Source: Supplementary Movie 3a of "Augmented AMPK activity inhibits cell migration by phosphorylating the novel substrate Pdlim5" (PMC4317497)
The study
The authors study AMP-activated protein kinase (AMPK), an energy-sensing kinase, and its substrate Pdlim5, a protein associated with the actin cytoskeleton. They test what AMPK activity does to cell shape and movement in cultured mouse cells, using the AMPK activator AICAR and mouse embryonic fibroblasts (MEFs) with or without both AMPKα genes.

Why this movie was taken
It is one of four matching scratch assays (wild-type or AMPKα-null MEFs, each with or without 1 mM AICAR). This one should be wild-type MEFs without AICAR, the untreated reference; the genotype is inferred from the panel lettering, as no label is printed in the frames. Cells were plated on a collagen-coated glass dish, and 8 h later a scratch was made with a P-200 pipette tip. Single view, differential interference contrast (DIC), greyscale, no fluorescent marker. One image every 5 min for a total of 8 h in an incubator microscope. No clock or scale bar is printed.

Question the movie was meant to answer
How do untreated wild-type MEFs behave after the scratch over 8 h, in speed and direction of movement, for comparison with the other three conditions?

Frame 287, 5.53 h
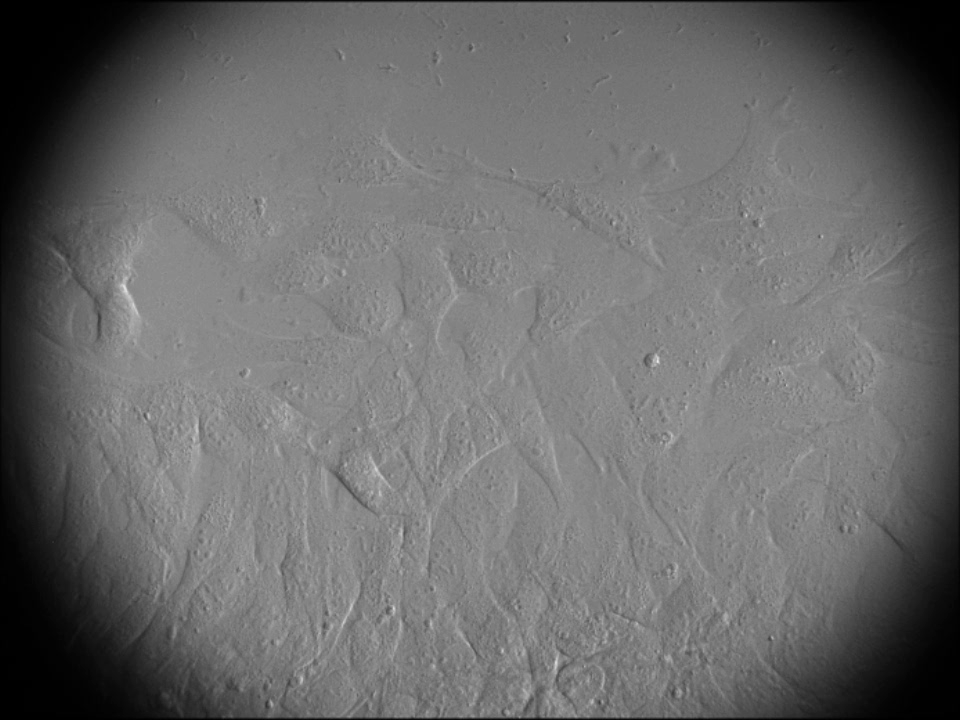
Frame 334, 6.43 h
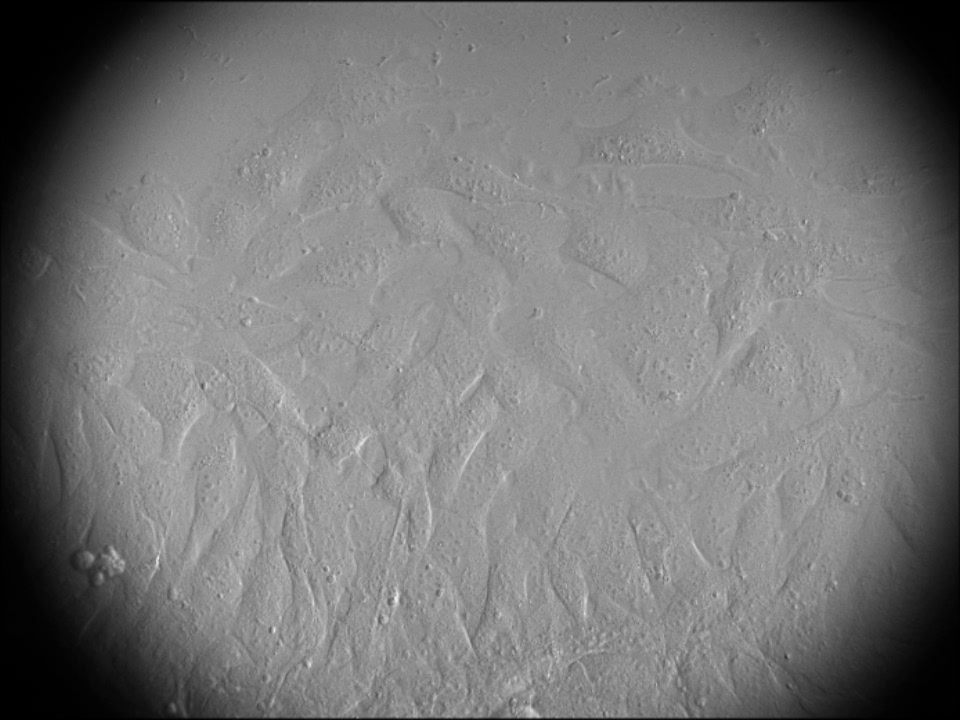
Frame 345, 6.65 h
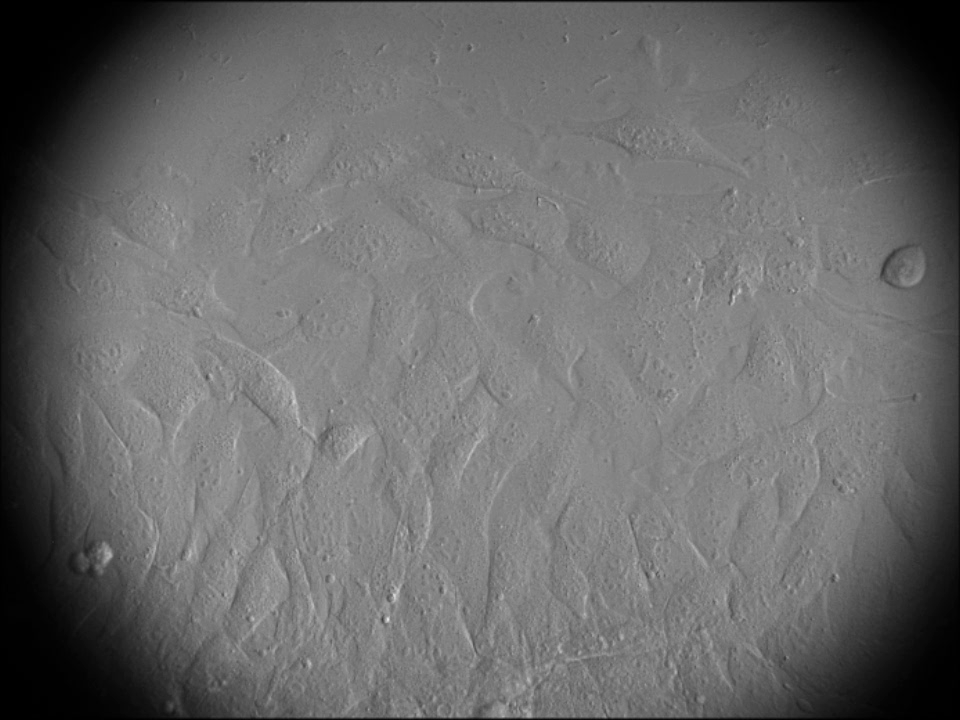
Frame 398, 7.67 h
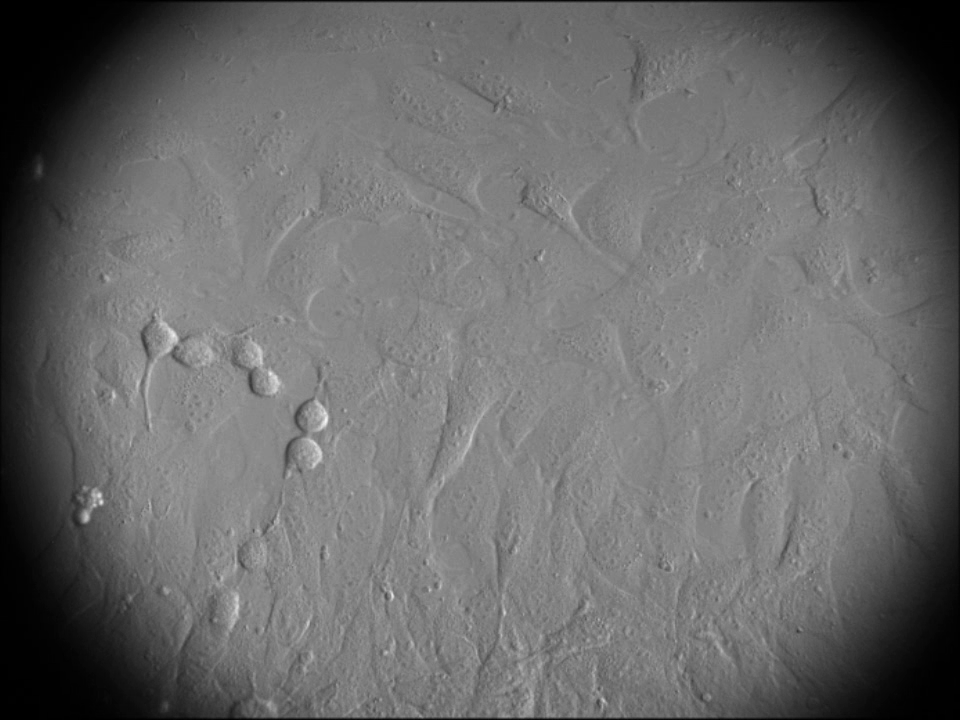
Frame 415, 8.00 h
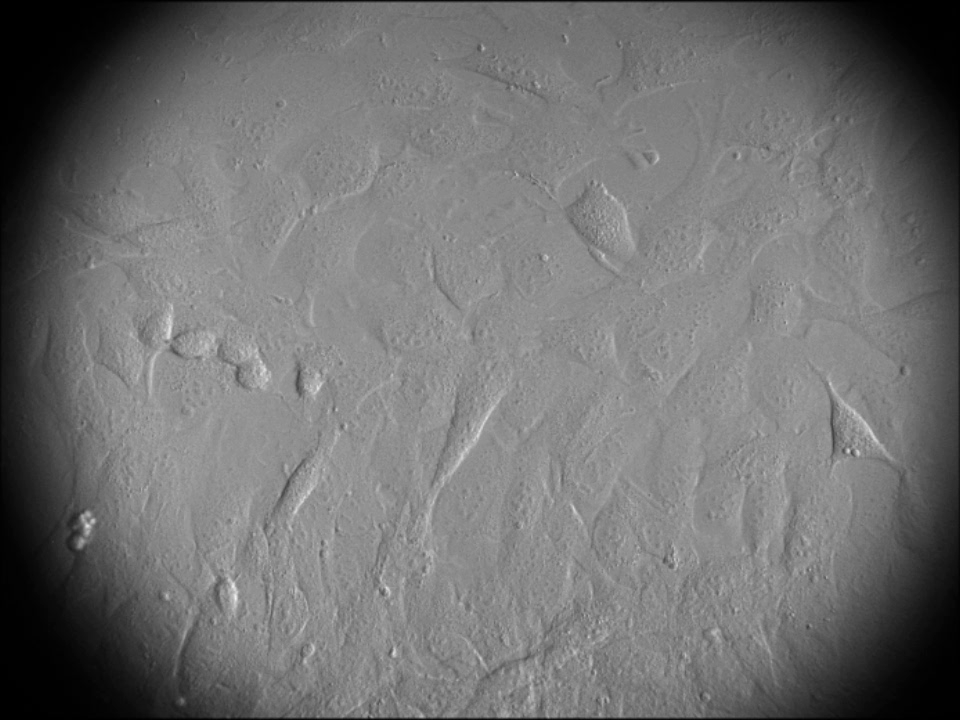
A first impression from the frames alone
Retained tethers, not time since cleavage, seem to predict which daughters re-adhere first. Seen: the untailed sphere divides by about 7.15 h, and its daughters are still thick and touching at 8.00 h. The last cell keeps strands at both ends, divides by about 7.67 h, and by 8.00 h its daughters have separated, one as a long spindle along the old strand. The younger pair therefore overtakes the older one. Other cells fit: the tethered daughter of the 3.61 h division flattens along its old tail first, and the margin cell that lost all visible attachments yields a daughter that stays spherical for about 2 h. The leftmost patch pair is a partial exception, since it has a tail but is still thick at 8.00 h. Known: retraction fibres can guide respreading. Inference: the number of surviving attachments may set a wide range of recovery times, so division costs migration time mainly in cells that detach fully.

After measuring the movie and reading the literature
Daughters holding old attachments flatten slightly sooner
In 38 divisions of wound-edge mouse fibroblasts, daughters of mothers that kept visible strands to the dish tended to flatten a little sooner, but the link is weak, fails in one of four movies and does not show that the strands are the cause.

What could not be shown comes first. Nothing here tests cause: no fibre was cut and no adhesion marker imaged. My own alternative, that neighbours cover the empty footprint, failed when I scored it on every division.

When an adherent cell divides it rounds up, often keeping thin strands to the dish, and its daughters flatten again. The first reader saw a younger pair overtake an older one and proposed that surviving strands, not elapsed time, decide who re-adheres first.

The event is real for one of two daughters. The untailed sphere furrows at f369 and its daughters are still thick and touching at f415, eight images later. The strand-bearing cell is two spheres at f398; by f415 one daughter is a spindle on the old strand, while its sister is still a small thick body. Two of the three tethered pairs in the same patch are slow. The file holds 72 distinct images, so a step is 5 or 6.8 min.

Across 38 divisions in the four matching movies, more strands went with faster recovery: the last daughter was flat after a median 5.5, 5, 4 and 3.5 images for zero, one, two and three or more strands (Spearman -0.42, p 0.009; stratified p 0.023). The trend is weak. It is not significant in the source movie alone (n=10, p 0.08), is absent in 3c, is not significant among cells with two strands or fewer, and is not confirmed by an automated recovery time (p 0.17). All six cells with three or more strands come from AICAR movies, five of six border bare substrate, and most had not fully rounded. Four of eight strandless pairs recover in an ordinary 5-6 images.

Both slowest strandless pairs look as if they lie on flat neighbours. Yet over all 38 divisions, bare-bordered and covered pairs do not differ significantly (medians 4 and 5 images, p 0.26), and 11 of 24 covered pairs finish within five images. An automated proxy failed its control and is discarded.

I conclude that retained contact and incomplete rounding weakly predict earlier flattening in these cells; strand number as a cause is untested. The source paper's Figure 4 and supplement plot only migration, blots and fixed stains. Fibre-guided respreading is established (PMC7614879), although there severed fibres went with faster respreading. What remains new is a modest association in one cell type, of low interest.

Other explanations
1. Tether number itself sets recovery time (first reader). For: the pooled trend. Against: the failures above; two-tether pairs take up to 9 images (3d 588,490; 3c 175,472, which blebs) and two tethered patch pairs are slow. About 0.2.
2. Footprint taken over by neighbours (my earlier preference). For: both slowest untethered pairs look as if they lie on flat neighbours; 6 of the 8 slowest pairs (last daughter 7 images or more) are covered. Against: scored on all 38 (14 bare-bordered, 24 covered), last-daughter medians are 4 and 5 images (p 0.26), first-daughter 3 and 4 (p 0.06); with tethers in the model bare substrate adds nothing (p 0.78); 11 of 24 covered pairs finish within 5 images; of the 4 untethered pairs that finish in 5-6 images 3 are covered. The automated bare-substrate proxy gave rho +0.17 (p 0.30), the wrong sign, but it failed its control (it reads 0.08 beside a visible bare patch and 0.21-0.32 for covered pairs), so it counts for nothing. That scoring was not blind. About 0.1 as a general cause; possible for the two extreme pairs.
3. Local condition of the late patch (crowding, sick cells): 3 of 4 patch pairs slow whatever their tethers. Against: the fourth gave a spindle in 3 images. About 0.13 for the patch.
4. Artefact of repeated frames, focus or drift: affects only the clock. Below 0.02.

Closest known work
- PMC7614879 (Ganguli 2023, opened), nearest. Same: retraction fibres persist in mitosis, store mother shape and guide daughter respreading; breaking them alters respreading. Differs: MCF10A cells and Ras-driven severing, where respreading was FASTER with broken fibres, opposite in sign to this claim. Left as new: only a weak per-division association of visible strand count with recovery time in MEFs at a wound.
- PMC10104879 (Nat Commun 2023, opened). Same: mitotic cells cannot reinforce ECM adhesion and strengthen adhesion to neighbours. Differs: force spectroscopy, no respreading times.
- Dix 2018, Lock 2018 and Mali 2010 are cited inside PMC7614879 for these ideas; not opened (title searches for Dix and Mali did not return them).
- PMC9106588 and PMC6122981: search results only.

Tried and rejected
- Neighbour cover as the general cause: scored on all 38 divisions, not supported.
- Automated bare-substrate proxy: failed its positive control.
- Automated recovery time: tracks visual times, does not confirm the tether effect.
- Effect carried only by the patch or the margin cell: rho stays about -0.45 without the four patch pairs and about -0.4 without patch and margin cell.
- AICAR or genotype effect: last-daughter medians 5.5, 4, 4, 5 images in 3a-d, one movie each, not interpretable.
- Repeated frames as artefact.
- Vascular smooth muscle movies 1 and 2 not opened: different cells.

